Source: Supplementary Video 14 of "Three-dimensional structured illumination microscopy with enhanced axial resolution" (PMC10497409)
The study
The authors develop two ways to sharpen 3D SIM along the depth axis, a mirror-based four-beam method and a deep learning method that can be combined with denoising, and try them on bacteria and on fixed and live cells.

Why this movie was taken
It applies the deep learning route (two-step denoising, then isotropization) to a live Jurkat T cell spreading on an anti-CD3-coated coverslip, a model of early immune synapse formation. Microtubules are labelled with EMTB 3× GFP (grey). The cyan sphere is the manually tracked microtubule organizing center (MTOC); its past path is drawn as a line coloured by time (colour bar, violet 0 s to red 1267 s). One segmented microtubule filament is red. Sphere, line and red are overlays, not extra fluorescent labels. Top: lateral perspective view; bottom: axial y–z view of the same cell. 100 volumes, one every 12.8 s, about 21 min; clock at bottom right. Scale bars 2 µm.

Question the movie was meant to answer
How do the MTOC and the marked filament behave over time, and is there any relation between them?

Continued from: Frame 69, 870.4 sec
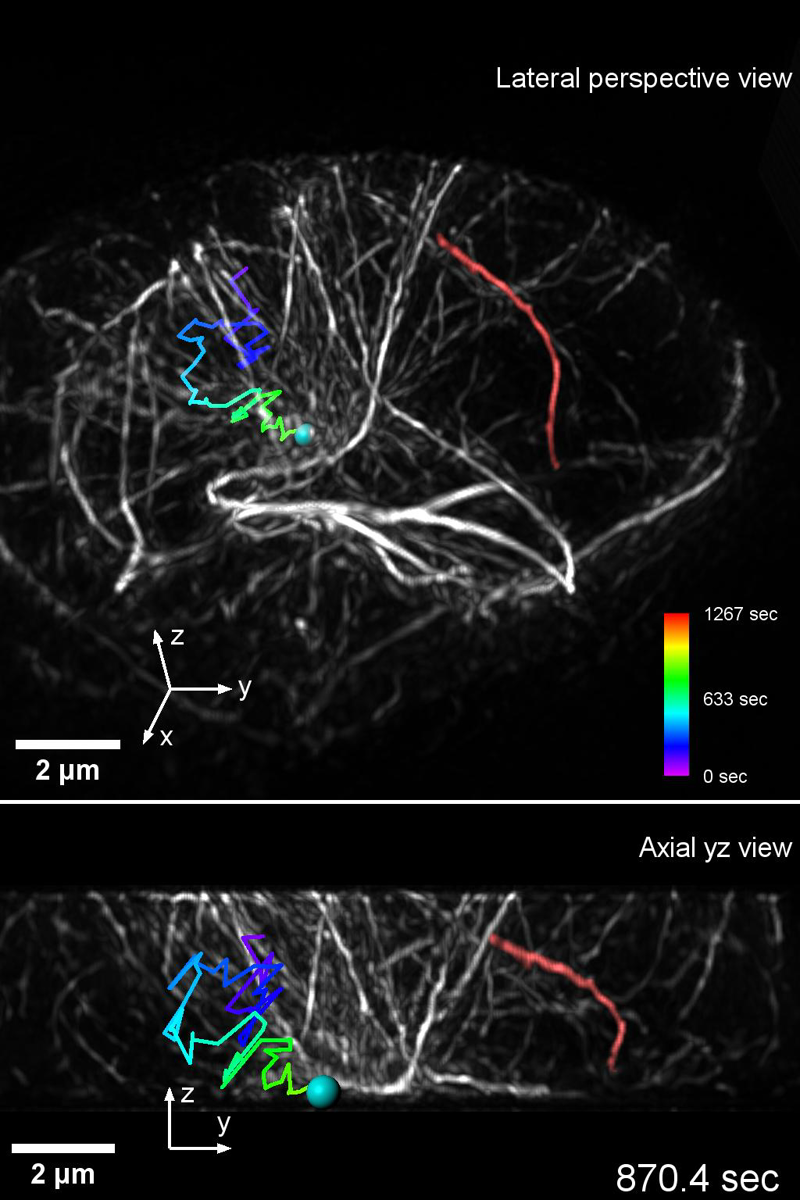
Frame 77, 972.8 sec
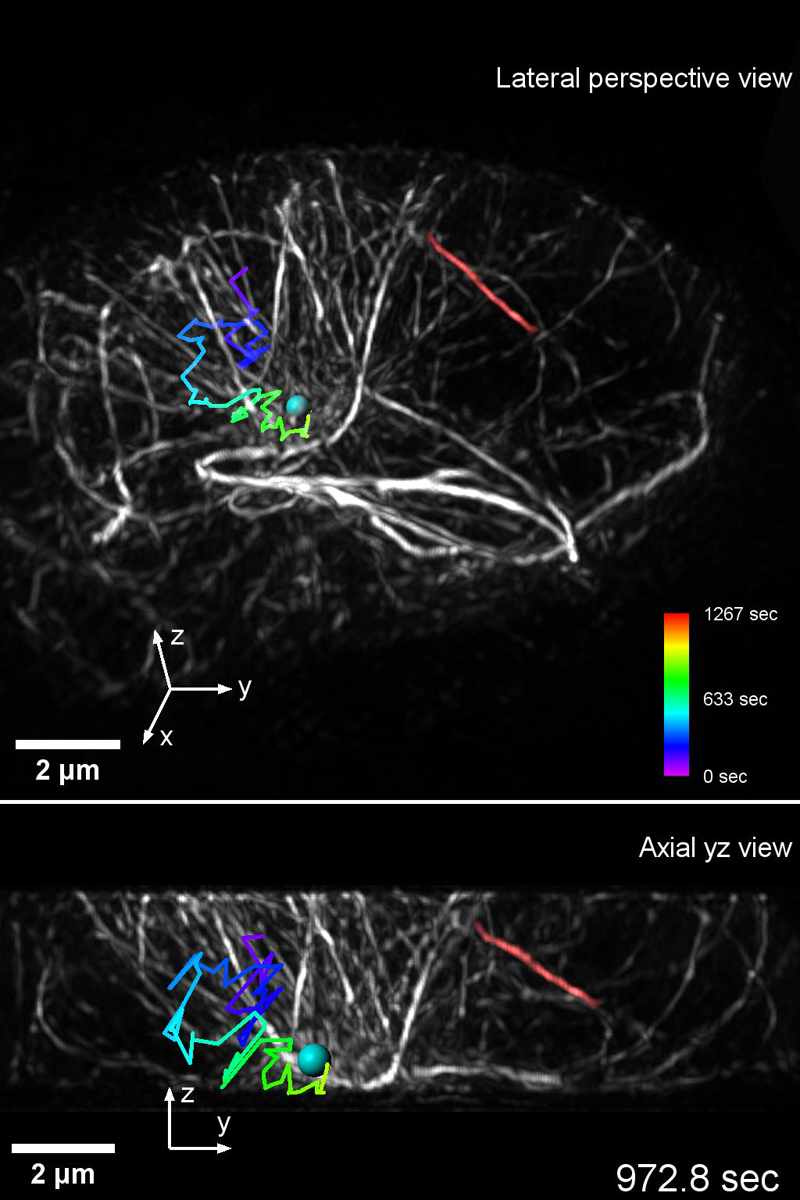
The MTOC loosens its hold near the presumed contact but does not spring far away. It stays low until 883.2 s, rises about 0.5 µm, mostly in one interval, then hovers within about 0.1 µm of that height, its steadiest spell so far, so the docking I proposed was premature. The basal loop shifts by a similar amount in the perspective view at the same time, yet lifts only about 0.2 µm axially. Network movement therefore contributes, with partial dynein release or recoil probably adding the rest.

The far cortical bundle also draws back inward by about 0.4 µm, undoing its earlier outward shift and suggesting renewed contraction.

The marked filament spans up to the volume ceiling again from 883.2 s, and its lower hook persists through the MTOC's rise. At 921.6 s the mark jumps to a strand beside the hook, and from 934.4 s it ends where the filament splits into two thinner strands, both of which run on downward unmarked. The lower part of the filament is therefore splitting apart, probably by unzipping of a bundle, more than depolymerizing. The split follows the MTOC's rise by about 25 s or more, which gives no support to direct coupling.

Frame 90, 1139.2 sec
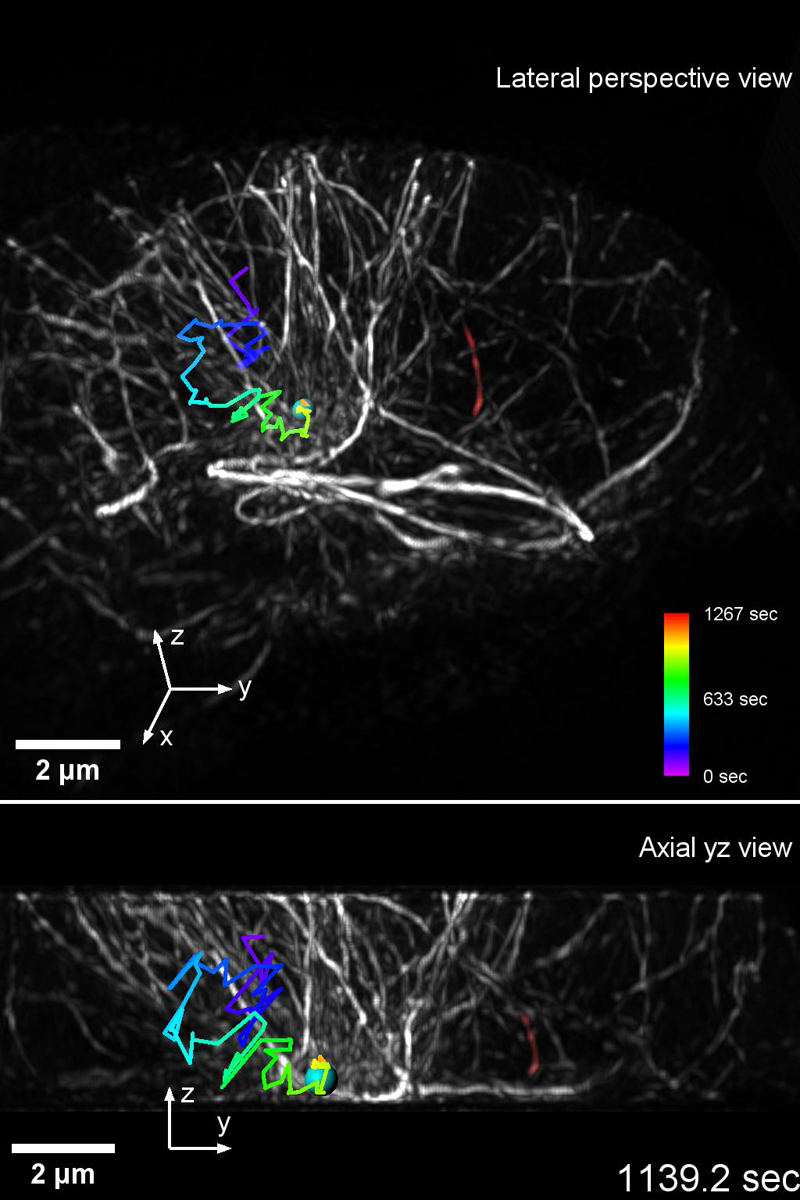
The MTOC stays near the presumed contact, moving by half a micrometre or less, with its recent path curled into a tight knot. It dips about 0.5 µm by 1024 s, recovers fully by 1062 s, then sinks again, dropping 0.3 µm between 1113.6 and 1126.4 s, and ends about 0.4 µm below its starting height. The network sinks by 0.3–0.4 µm across the cell, so much of the net descent is shared; whole-cell settling or focus drift could produce that. Sustained dynein capture or crowding against the cortex could limit excursions, but neither is shown directly.

The marked filament unzips rather than simply disassembling. Its marked part shortens from about 2.7 to 1.5 µm between 985.6 and 1049.6 s, but its lower end follows the fork where two thin strands diverge, and both strands remain visible below it. At 1113.6 s one of these lower strands is marked again across a gap, at 1126.4 s the mark forms one continuous filament about 3 µm long, and by 1139.2 s only the lower piece, about 1 µm long, stays marked. Such gains and losses within single intervals point to segmentation, although part of the upper strand may also be lost. The unzipping continues while the MTOC dips and recovers, so no consistent coupling emerges.

The upright arm of the bundle loop on the MTOC's side fades and the bundle above the junction fans apart, consistent with wider unbundling or depolymerization.

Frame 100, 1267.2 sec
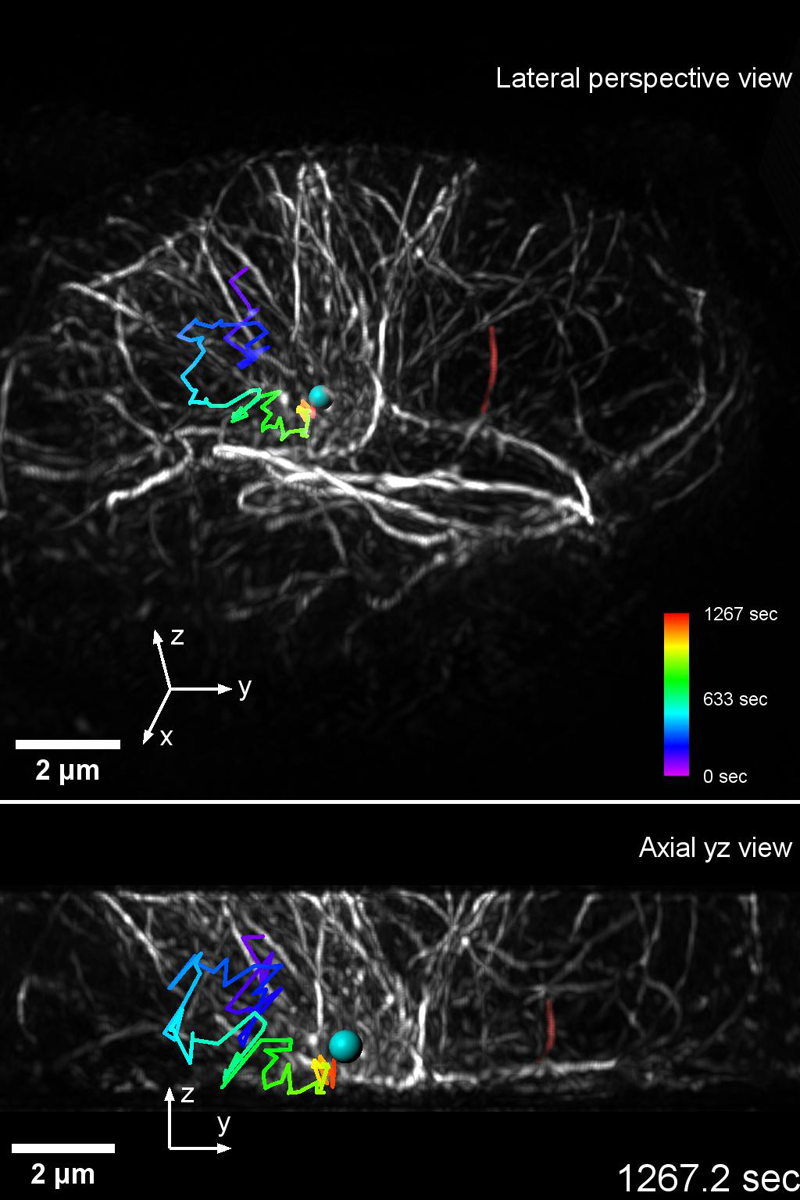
The MTOC ends the recording about 1 µm above the presumed contact, so stable docking is not seen. It stays low until about 1178 s, dips to about 0.4 µm at 1190.4 s, then climbs by roughly 0.9 µm over three intervals to 1228.8 s. It gives back only about 0.2 µm and drifts about 0.5 µm toward the filament's side. Partial release of dynein pulling, with elastic recoil, could lift it.

The basal bundles also lift and shift the same way, and microtubules across the cell rise by about 0.4 µm. Roughly half of the MTOC's net rise is therefore shared, by the network or possibly by focus drift. The bundle from the junction to the far flank bows into an arch, suggesting compression, while the far cortical bundle thins.

The marked filament persists as a piece of about 1 µm, briefly longer around 1165 s, with thin unmarked strands around it. It drifts about 0.4 µm alongside the MTOC but does not rise with it. Across the movie, the MTOC makes a net descent of about 2 µm through repeated dips and rebounds; shared transport accounts for most common motion, with no evidence of direct coupling.

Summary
Anti-CD3 triggers T-cell receptor signalling. In Jurkat cells on such glass, membrane-anchored dynein pulls the centrosome to the contact within minutes (PMC7817182). This T cell begins with its MTOC about 3 µm above the presumed coverslip. Until about 320 s the MTOC dips by 1 µm or more but returns near 3 µm. It then drops about 2 µm by 435 s, and makes deeper visits at 435, 537–563 and 614–640 s, still springing back. It is lowest for longest at 793–883 s, about 0.2–0.4 µm up, then rises 0.5 µm and holds almost still from 896 to 1011 s. After two more dips it climbs 0.9 µm by 1228.8 s. Its net descent is about 2 µm, without stable docking. Both flanks of the network draw inward from about 400 s, while thick bundles settle, kink, open and rejoin. The marked filament joins a strand from the MTOC's side at 614 s, parts from it by about 800 s, then splits into thinner strands. Dynein pulling, elastic recoil and cortical contraction are plausible causes, but none is labelled.

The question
The movie answers this partly. The MTOC descends in irregular steps and shifts about 1.6 µm toward the filament's side. The filament moves about 3.5–4 µm inward, most of it between 380 and 630 s (0, 243.2, 499.2, 729.6 and 1267.2 s). Their y separation widens to nearly 11 µm by about 300 s, then falls to about 4 µm, a slow convergence shared with the surrounding network. Stepwise coupling is not evident: from one volume to the next, MTOC and filament movements are at most weakly and not significantly correlated, whereas each moves measurably with the network near it. The filament even ignores the MTOC's 1 µm jump at 652 s, when the joined strand offers a possible physical path between them. A weak link remains possible. Marked length is a poor guide to filament length, because the top often leaves the imaged volume, the peak at 614–730 s includes the joined strand, and later shortening leaves unmarked strands in place. One filament in one cell cannot establish causation.

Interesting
The MTOC drops and rebounds repeatedly, with no single period, and its steps shrink as it nears the contact before growing slightly again. Intermittent dynein engagement against an elastic load could do this; opposing dynein pulls at the synapse edge are thought to make the centrosome oscillate laterally (PMC7900162). I am confident of the reversals and net descent, less of their cause; manual tracking may exaggerate single steps. Automated tracking with a centrosome marker, plus acute dynein inhibition, would test it.

The marked filament and a strand from the MTOC's side meet over the presumed nucleus, form one arch for about two minutes, then separate. This may be crosslinking of antiparallel or overlapping microtubules as contraction pushes them together. I am confident they meet and part, unsure whether the joint bears load. Plus-end and crosslinker labels, with laser cutting of the arch, would show polarity and tension.

Thick basal bundles persist as fine strands turn over, kinking, opening and rejoining into a loop around 500–780 s, while both flanks converge. Actomyosin contraction could compress them into a crosslinked frame near the nucleus. I am confident of the remodelling, unsure of its function, and EMTB itself may promote bundling. Imaging F-actin and the nucleus with and without myosin II inhibition, using low-expression tubulin tags, would test this.

